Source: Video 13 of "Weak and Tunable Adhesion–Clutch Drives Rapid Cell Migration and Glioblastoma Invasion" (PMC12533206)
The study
The authors study how migrating cells, including mouse dendritic cells and patient-derived human glioblastoma cells (KNBTG-8), pass force from moving actin filaments to their surroundings. They test the role of shootin1b, a splice variant of the neuronal clutch-linker protein shootin1a, which couples actin flow to the substrate.

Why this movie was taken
It is traction force microscopy at the tip of the tumor microtube, a long protrusion at the front of a glioblastoma cell. Left panel: control RNAi. Right panel: shootin1b RNAi. Cells sit on a soft polyacrylamide gel (about 266 Pa) coated with poly-D-lysine and laminin, with embedded 200-nm fluorescent beads. Green marks each bead's original position and red its displaced position; the two overlap as yellow. Bead displacement reports gel deformation. Blue is EGFP from the RNAi vector, showing the cell; grey is DIC. White dashed lines, where drawn, mark the cell boundary. Confocal images were taken every 3 s; the matching figure covers 180 s, but whether the movie covers exactly this span is unsure. No clock or scale bar is visible in the frames checked.

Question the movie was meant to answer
How do the beads under and around the protrusion tip behave over time, and does this differ between control and shootin1b RNAi cells?

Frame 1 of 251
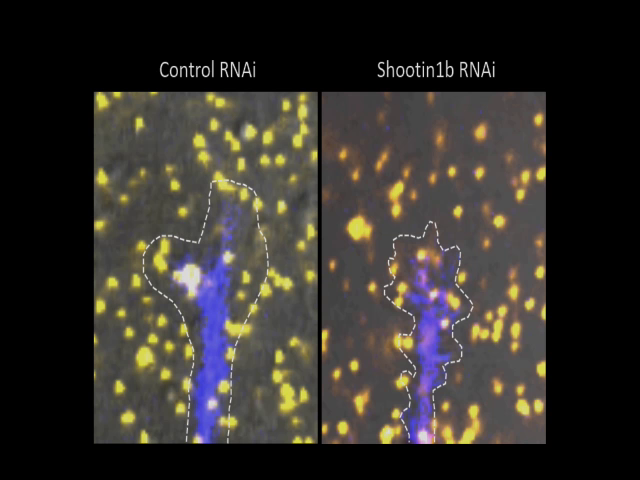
Each panel shows the leading end of a glioblastoma cell's tumor microtube, which probes and pulls on a soft laminin-coated gel. In migrating cells generally, actin polymerizes at the front edge and flows rearward, driven by polymerization and myosin contraction. Clutch molecules link this flow to adhesion receptors, so the flow drags the substrate backward while the edge is pushed forward. Shootin1a does this in neurons; the experiment asks whether shootin1b does so here, using embedded beads as strain gauges. If the clutch is lost, actin should slip over the adhesions and the beads should move less.

The control microtube ends in a broad, two-lobed tip. EGFP fills its thick core but fades toward the outlined margin, as expected if the periphery is a thin, cytoplasm-poor sheet. The shootin1b RNAi tip is narrower and jagged, with short projections along its shaft, though one cell per condition cannot tie that shape to the knockdown.

Current and original bead positions coincide almost everywhere, including under both tips, so no clear gel deformation is visible yet. The slight mismatch in the knockdown panel also occurs far from the cell, so it probably reflects channel balance or focus rather than traction. Whether the tips are truly relaxed or this frame simply serves as the reference cannot be decided yet.

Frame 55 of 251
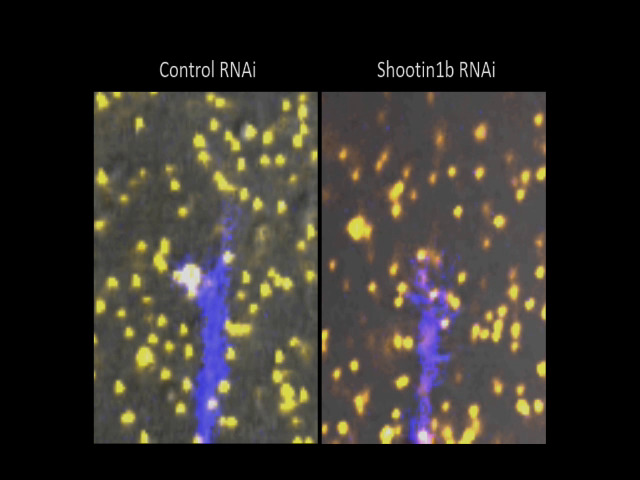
Neither microtube tip visibly advances, retracts or pulls on the gel over this interval. EGFP keeps the same distribution in both cells, down to its fine texture, and the beads under and beside the tips keep their places, with current and original positions still overlapping. The drawn outlines have gone, but that is a change of annotation and not a loss of the cell margin.

Such complete stillness is more than a quiet protrusion would be expected to show, since EGFP-filled cytoplasm normally shifts and its signal fluctuates between 3-s exposures. Probably the opening time point is being held to show the cell boundaries, so this stretch says nothing about whether actin is coupled to the substrate in either cell.

With the outlines gone, beads along the margins are easier to see, including those at the control cell's leading edge, where clutch-transmitted traction might appear. They show no clear displacement yet, so the comparison between control and knockdown remains open.

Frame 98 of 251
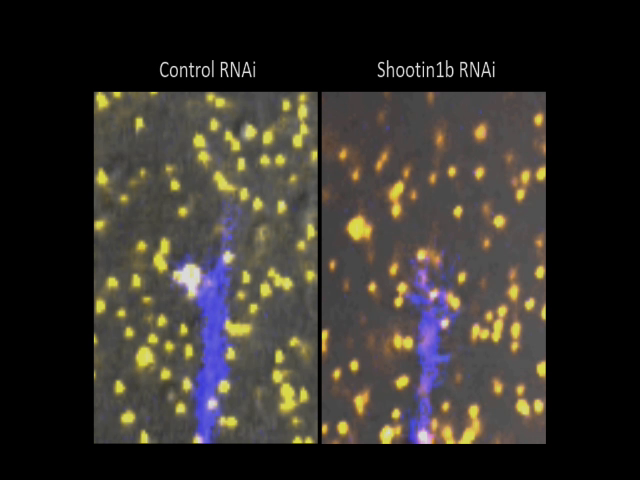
Neither microtube tip visibly advances, retracts or deforms the gel over this interval. Beads under and beside both tips, and far from the cells, stay in register with their original positions, including those at the base of the control cell's slender leading extension and around the knockdown cell's ragged tip. EGFP keeps essentially the same pattern, with only faint differences in its texture along the control extension, too small to count as cytoplasm moving.

The stillness therefore still fits a held opening time point better than two inactive cells, and matching beads in the two panels cannot be read as equal traction. If live frames have only just begun, any clutch-transmitted pull is still below what the beads can show here. A real pull should move beads near the tip away from their reference while distant beads stay put.

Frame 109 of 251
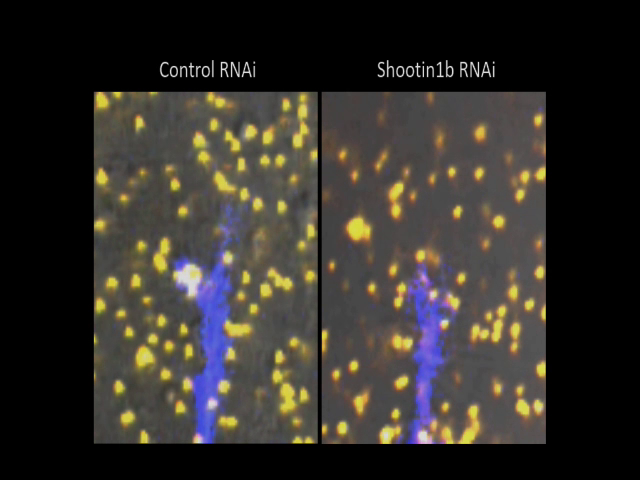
Live recording has now clearly begun, which supports the earlier reading of a held opening image. EGFP is repatterned from one exposure to the next in both microtubes, while neither tip shows a sustained advance or retreat. In the knockdown cell, thin side extensions and the strands at the ragged tip appear and vanish between exposures. Some may be short-lived protrusions, but EGFP is so sparse there that detector noise could give the same flicker. In the control cell, EGFP becomes somewhat clearer in the side lobe by the bead cluster, perhaps because cytoplasm is entering it.

Beads under and beside both tips still lie over their original positions. The faint colour fringes also occur on beads far from the cells, so they are not local traction. Matching beads therefore start to carry information, but over so short a stretch they show only that neither cell visibly changed its pull. They cannot yet separate a slipping clutch from an engaged one under low or steady load.

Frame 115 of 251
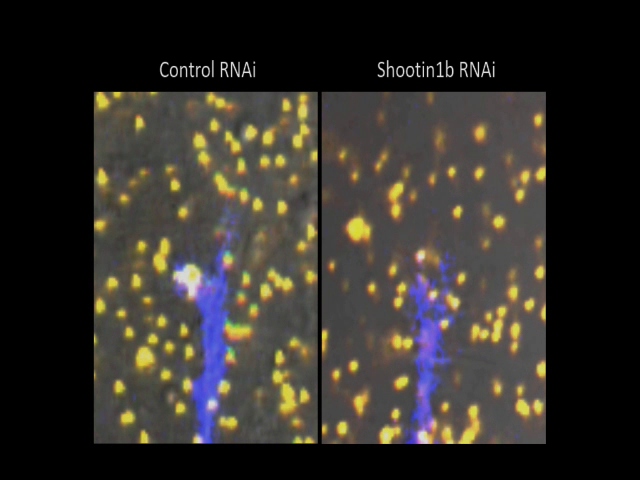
The control microtube has begun to pull on the gel, the first clear traction in this movie. Beads along its slender leading extension and the flank opposite the side lobe, plus some just ahead of the tip, now sit rearward of their original positions, toward the cell body. The offset builds over a few exposures, while distant beads and those on the side-lobe side stay in register, so it is local strain and not stage drift. The tip does not visibly advance, so the pull is not yet matched by net extension. Rearward actin flow gripping laminin through engaged clutches would probably do this, though myosin shortening of the whole tip could add to it; actin itself is not imaged.

The knockdown cell's beads keep their places, with only the fringe seen everywhere. Its EGFP-filled strands do change: a thin side projection stands out from the shaft in the latest exposure only, along a faint streak already visible by DIC. It may be a short process, so this tip could be protruding without detectable pull, but one exposure cannot show that it lasts. That fits a slipping clutch, but traction could be intermittent in both cells.

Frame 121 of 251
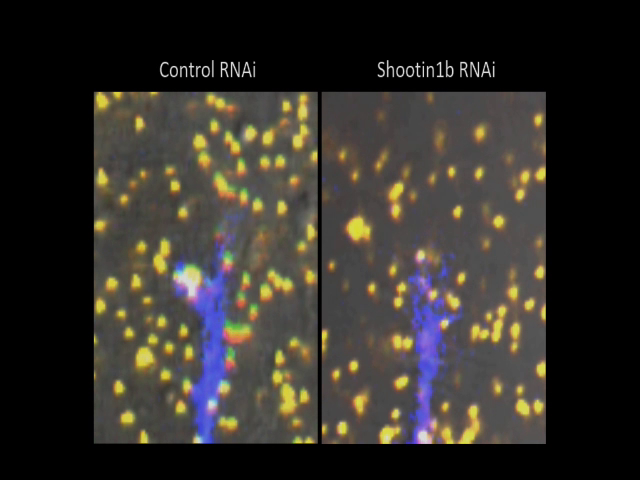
The control microtube keeps tightening its grip on the gel, and the load now spreads to its other side. Beads along the flank opposite the side lobe and under the leading extension have moved roughly twice as far rearward as at the first clear pull. Beads ahead of the tip are also offset, as expected when local traction strains the surrounding elastic gel. Beads at the side lobe and beside the rear of the shaft have begun to follow, by less than half as much, while distant ones stay in register. The strain accumulates without visible recoil, so the tip is holding a growing load, probably because adhesions remain engaged while actin flow or myosin contraction pulls on them. The tip does not advance: EGFP thins in the leading extension and its dense part ends farther back, perhaps because cytoplasm is drawn rearward as the pull grows.

The knockdown tip redistributes EGFP among its strands without visibly displacing nearby beads. Its thin side projection gives way to a low bulge, which is weak evidence for stable protrusion. The contrast now favours poorer force transmission after shootin1b loss, but weak actin flow or contraction could look the same.

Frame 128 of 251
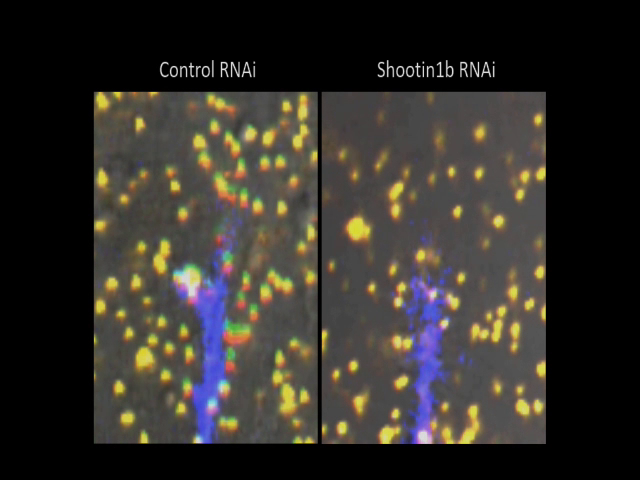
The control microtube keeps adding load to the gel, and the strain now reaches farther ahead of the tip and back along the shaft. Beads under the leading extension and along the flank opposite the side lobe move about a third farther rearward. Several beads well in front of the extension show the same offset, and the side-lobe cluster follows more strongly. A bead on the side-lobe side of the rear shaft has shifted about twice as far as in the previous interval, and those under the rear of the shaft are offset too. The most distant lateral beads stay almost in register, so drift cannot explain the pattern. An elastic gel pulled backward at the tip would stretch this way, and the lack of recoil suggests that the adhesions are holding. EGFP shows no advance of the extension.

The knockdown tip keeps rearranging its sparse EGFP strands, and a brief bulge on its shaft subsides, yet adjacent beads remain in register. Its changing shape is therefore not accompanied by detectable traction, consistent with poor clutch coupling; weak actin flow or contraction remains possible.

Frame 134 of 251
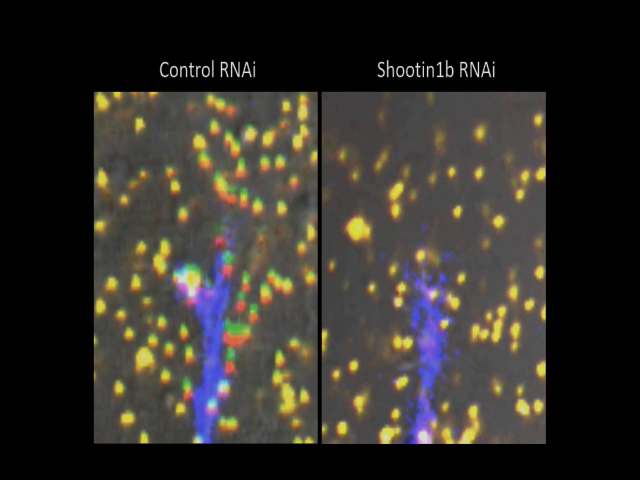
The control microtube keeps its grip, and its loading slows along the flank while continuing under the leading extension. Flank beads creep only slightly farther rearward, as if pull and elastic resistance are approaching balance there. The bead under the extension moves back by about as much as in the preceding interval, and the side-lobe side joins further: a bead beside the rear of the shaft now separates clearly from its original position, without recoil anywhere near the tip. Engaged clutches carrying a sustained actomyosin load would probably do this. EGFP shows no advance of the extension, so the grip is not yielding net outgrowth.

The knockdown tip still reshuffles its EGFP strands, mostly no more than exposure-to-exposure flicker. A faint streak visible by DIC appears beside its shaft and lasts several exposures, possibly a thin, EGFP-poor process, though focus change or debris could also explain it. Beads next to it and around the tip stay in register, so the contrast in force transmission holds; actin flow itself remains unseen.

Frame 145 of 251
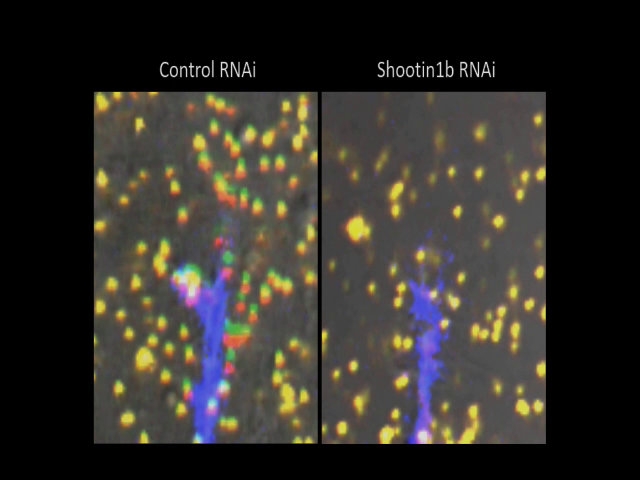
The control microtube keeps its adhesions loaded, and the load now grows most at the leading extension. The bead under the extension moves farther rearward, leaving a clear gap from its original position, and beads just ahead of the tip follow. The flank beads and the side-lobe cluster gain only a little, and the cluster remains displaced by only about half as much as the extension bead. EGFP in the extension keeps thinning over successive exposures, and its dense part now ends near the fork with the side lobe. Cytoplasm is probably withdrawing from the extension as actomyosin pulls, while whatever grips the gel there stays attached. The tip still gains no ground.

The knockdown tip gathers EGFP into a denser front with a constriction behind it, yet beads there stay in register. The faint streak beside its shaft briefly carried EGFP and then disappeared, which makes a short-lived thin process more likely than debris. The bead beside it did not move, so this cell remodels without measurable grip. That fits a lost clutch, although weak actin flow or contraction remains possible.

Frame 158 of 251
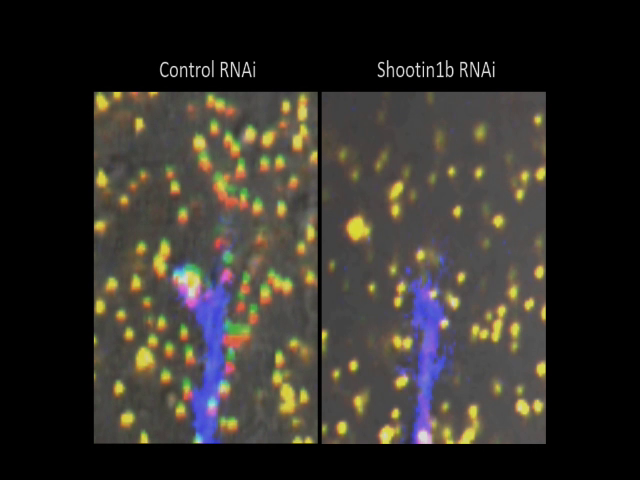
The control microtube now holds its grip nearly steady. The flank beads stay about as far rearward as before, and only the bead under the leading extension creeps back slightly. Beads ahead of the tip keep their offset without recoil. Rearward pull and the gel's elastic resistance therefore seem close to balance, probably because clutches and adhesions keep bearing the actomyosin load rather than letting go. EGFP does not return to the extension: its dense part stays back near the fork in every exposure, so the withdrawal is lasting and not a flicker. The tip still gains no ground.

The knockdown microtube refills the constriction behind its front early in this interval, and its EGFP core then stays continuous. That narrowing was thus transient, perhaps from shifting cytoplasm or thickness. A side bulge on the shaft recurs in changing form, while the finest strands merely flicker. The beads touching these regions remain in register, so the cell reshapes without detectable traction. This still favours weak clutch coupling, though weak actin flow or contraction is not excluded.

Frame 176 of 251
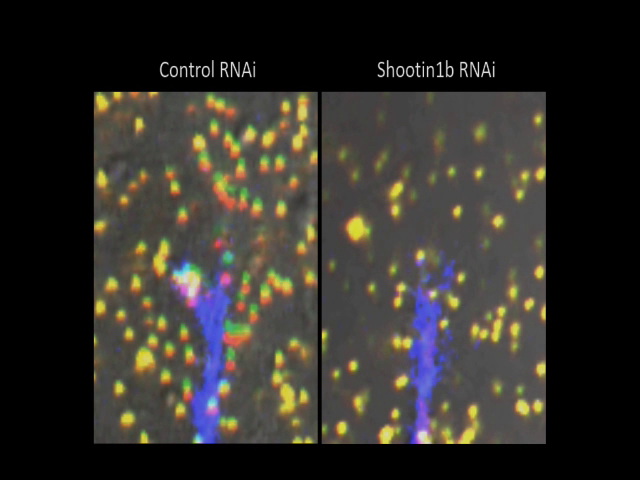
The control microtube still holds the gel under load, but its grip now seems to shift slightly toward the front. The bead under the leading extension creeps a little farther rearward, while the heavily displaced cluster on the flank and the bead behind it ease slightly back toward their original positions, still clearly strained. Perhaps some flank adhesions are slipping or bearing less actomyosin force while those at the front stay engaged. The easing is small and partial, so it is not release of the whole tip. The EGFP-filled extension gains no ground.

The knockdown microtube spreads its EGFP more evenly: the dense front narrows as the shaft behind it broadens, probably by cytoplasm moving or the shaft flattening. An EGFP strand beside the tip recurs and ends denser, so a thin process may persist there, although its fragments flicker. Beads touching these regions stay in register, so remodelling still occurs without detectable traction. That fits weak clutch coupling, but low contractility or slow actin flow remains possible.

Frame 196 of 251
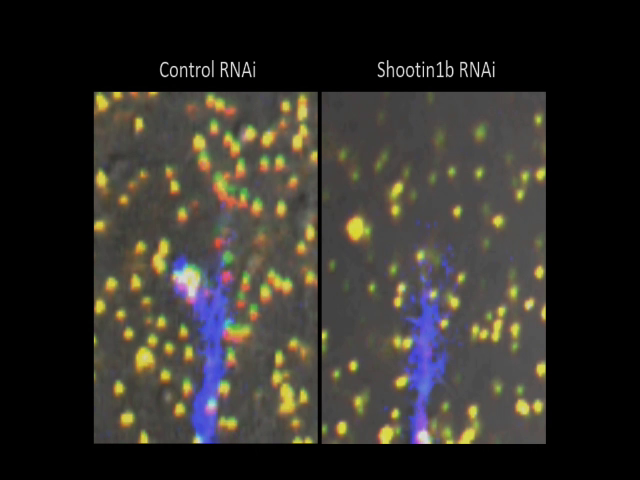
The control microtube is easing its pull along the flank and shaft while still gripping at the front. The flank cluster and the bead behind it recoil further toward their original positions, as does the bead across the rear of the shaft, strengthening the partial unloading suspected earlier. The bead under the leading extension recovers only slightly, and beads ahead of the tip remain offset. Flank adhesions or clutches are probably slipping, or actomyosin pull is falling there; the gel's elasticity then draws the beads back. EGFP fills the side lobe again over many exposures and its front edges forward, so cytoplasm probably re-enters this lobe as the load drops. The extension shows only sparse, patchy EGFP, so renewed outgrowth there is only possible.

The knockdown microtube keeps reshaping: its EGFP front narrows while the shaft behind becomes broader and spikier, although individual side strands flicker. Adjacent beads neither pull away nor recoil, so this cell still shows no loading cycle. That fits poor clutch coupling, with weak actin flow or contraction still possible.

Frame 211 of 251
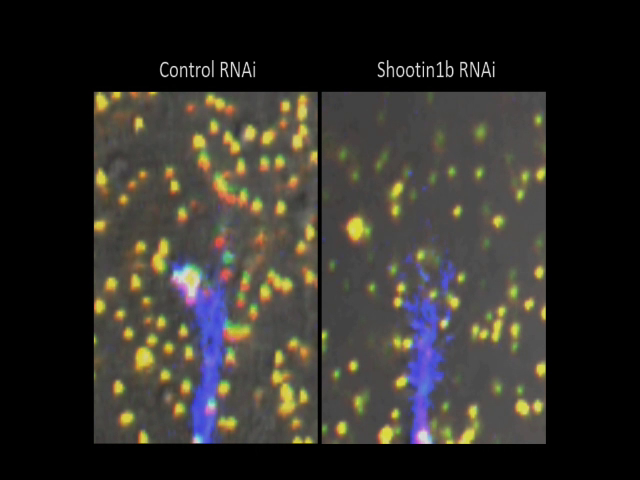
The control microtube is letting more of its load go, and the unloading now reaches the front. Several beads ahead of the tip move back toward register, and the bead under the leading extension recovers somewhat but keeps a clear gap, so grip remains there. The flank cluster recoils only slightly more and then settles at about half its peak offset, so this side is also not fully released. Clutches or adhesions are probably slipping, or actomyosin pull is declining, while the elastic gel springs back; without actin images these cannot be separated. EGFP in the side lobe peaks and then declines, while the extension keeps only faint, patchy signal and gains no ground.

The knockdown microtube keeps a strand of EGFP beside its tip in nearly every exposure, broken at times but ending denser, which strengthens the case for a real thin process over detector flicker. Its front also frays into short branches. Nearby beads stay in register, so this cell still protrudes or remodels without detectable traction, as weak clutch coupling would predict, although low contractility could do the same.

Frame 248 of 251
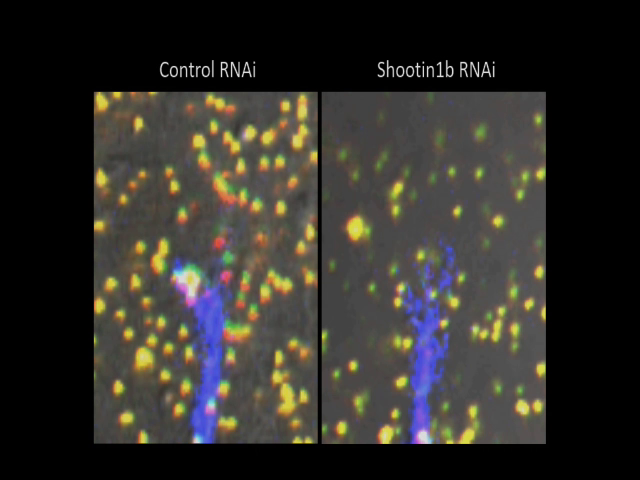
The control microtube stops unloading and ends the recording still gripping the gel. The bead under the leading extension and those at the fork and side lobe shift slightly rearward again, while the flank cluster merely stops recoiling. Some clutches probably still carry actomyosin load or have re-engaged, but the shift is too small to establish a second pull. The extension has gained no ground over the movie and ends with much less EGFP than at the start, its dense part having withdrawn to the fork.

The knockdown tip briefly fills with EGFP, then frays into thin branches while a strand appears along its shaft, yet adjacent beads stay in register. From about frame 221 both cells are unchanged down to their EGFP texture, so the last image is probably being held, and the branches' persistence says nothing about their stability.

Across the live stretch, only the control cell builds, holds and partly releases traction. That supports shootin1b helping transmit force to laminin, but with one cell per condition and actin unseen, weaker flow or contraction remains possible.

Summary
A migrating tip pulls on its substrate when rearward-moving actin is linked through clutch molecules to adhesions on laminin. Shootin1b has been reported to do this linking in migrating olfactory interneurons, where shootin1 knockout reduces traction [PMC7490296]. Bead displacement reports the resulting gel strain; actin and adhesions are not imaged. The opening image is held until about frame 98 and the last from about 221. Between them lie about 60 exposures, about 180 s if each is 3 s.

In the control microtube, beads lie in register at 109. By 115 they shift toward the cell body along one flank and the leading extension; by 121 the side lobe and rear shaft begin to follow, and by 134 strain reaches well ahead of the tip. The flank peaks near 164 (roughly 95 s into the live stretch) and the extension bead near 176 (roughly 115 s), at nearly two bead-image widths. Flank beads then recoil to about half their peak, while the front stays loaded to the end. EGFP withdraws from the extension rather than advancing: thinning is clear by 121, and its dense part ends near the lobe fork from 145 onward.

The knockdown microtube changes its EGFP pattern and ends with a frayed tip, without clear bead displacement.

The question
Beads around the control tip move rearward, hold and partly return, whereas beads around the shootin1b RNAi tip shift by no more than about a fifth of a bead width, no more than beads far from that cell. Frames 109, 134, 176 and 248 show this difference clearly. The movie therefore answers the descriptive question clearly for these two cells, and the mechanistic one only partly. Reduced traction fits loss of a shootin1b clutch, but weaker actin flow, contraction or adhesion would look similar. In the paper's actin movie (Supplemental Video 12), rearward-moving actin is visible in both conditions, and I find no sign that it is slower after RNAi. That argues against absent flow, but those are other cells, of unknown relative scale. One cell per condition cannot establish a general effect. The current-bead signal also weakens across the knockdown panel, so very small displacements could be missed, but not shifts as large as the control's.

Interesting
1. The control tip unloads unevenly: flank beads recoil from about 164 while the extension bead still moves rearward until about 176 and then stays displaced. Separate adhesion groups may slip independently. I am fairly sure of the pattern, not the cause. Test by imaging paxillin and actin speckles together with traction maps.

2. The control extension loses EGFP while the gel beneath it stays strained. The side lobe behaves differently: EGFP at its tip falls as its beads load, recovers to about 204 as they unload, then drops again. Perhaps cytoplasm withdraws from the extension while a thin, EGFP-poor sheet keeps gripping. Bleaching alone is unlikely, since the side lobe does not fade overall; thinning or local focus change remain possible. Confidence in the EGFP loss is good, in a persisting sheet low. Test with a membrane marker and volumetric imaging.

3. The knockdown tip forms EGFP strands and branches without detectable traction, so reshaping may need less substrate coupling than pulling does. Confidence is moderate for the larger strands and low for the finest, which flicker like noise. Test with membrane and actin markers in many cells, with RNAi-resistant shootin1b rescue.

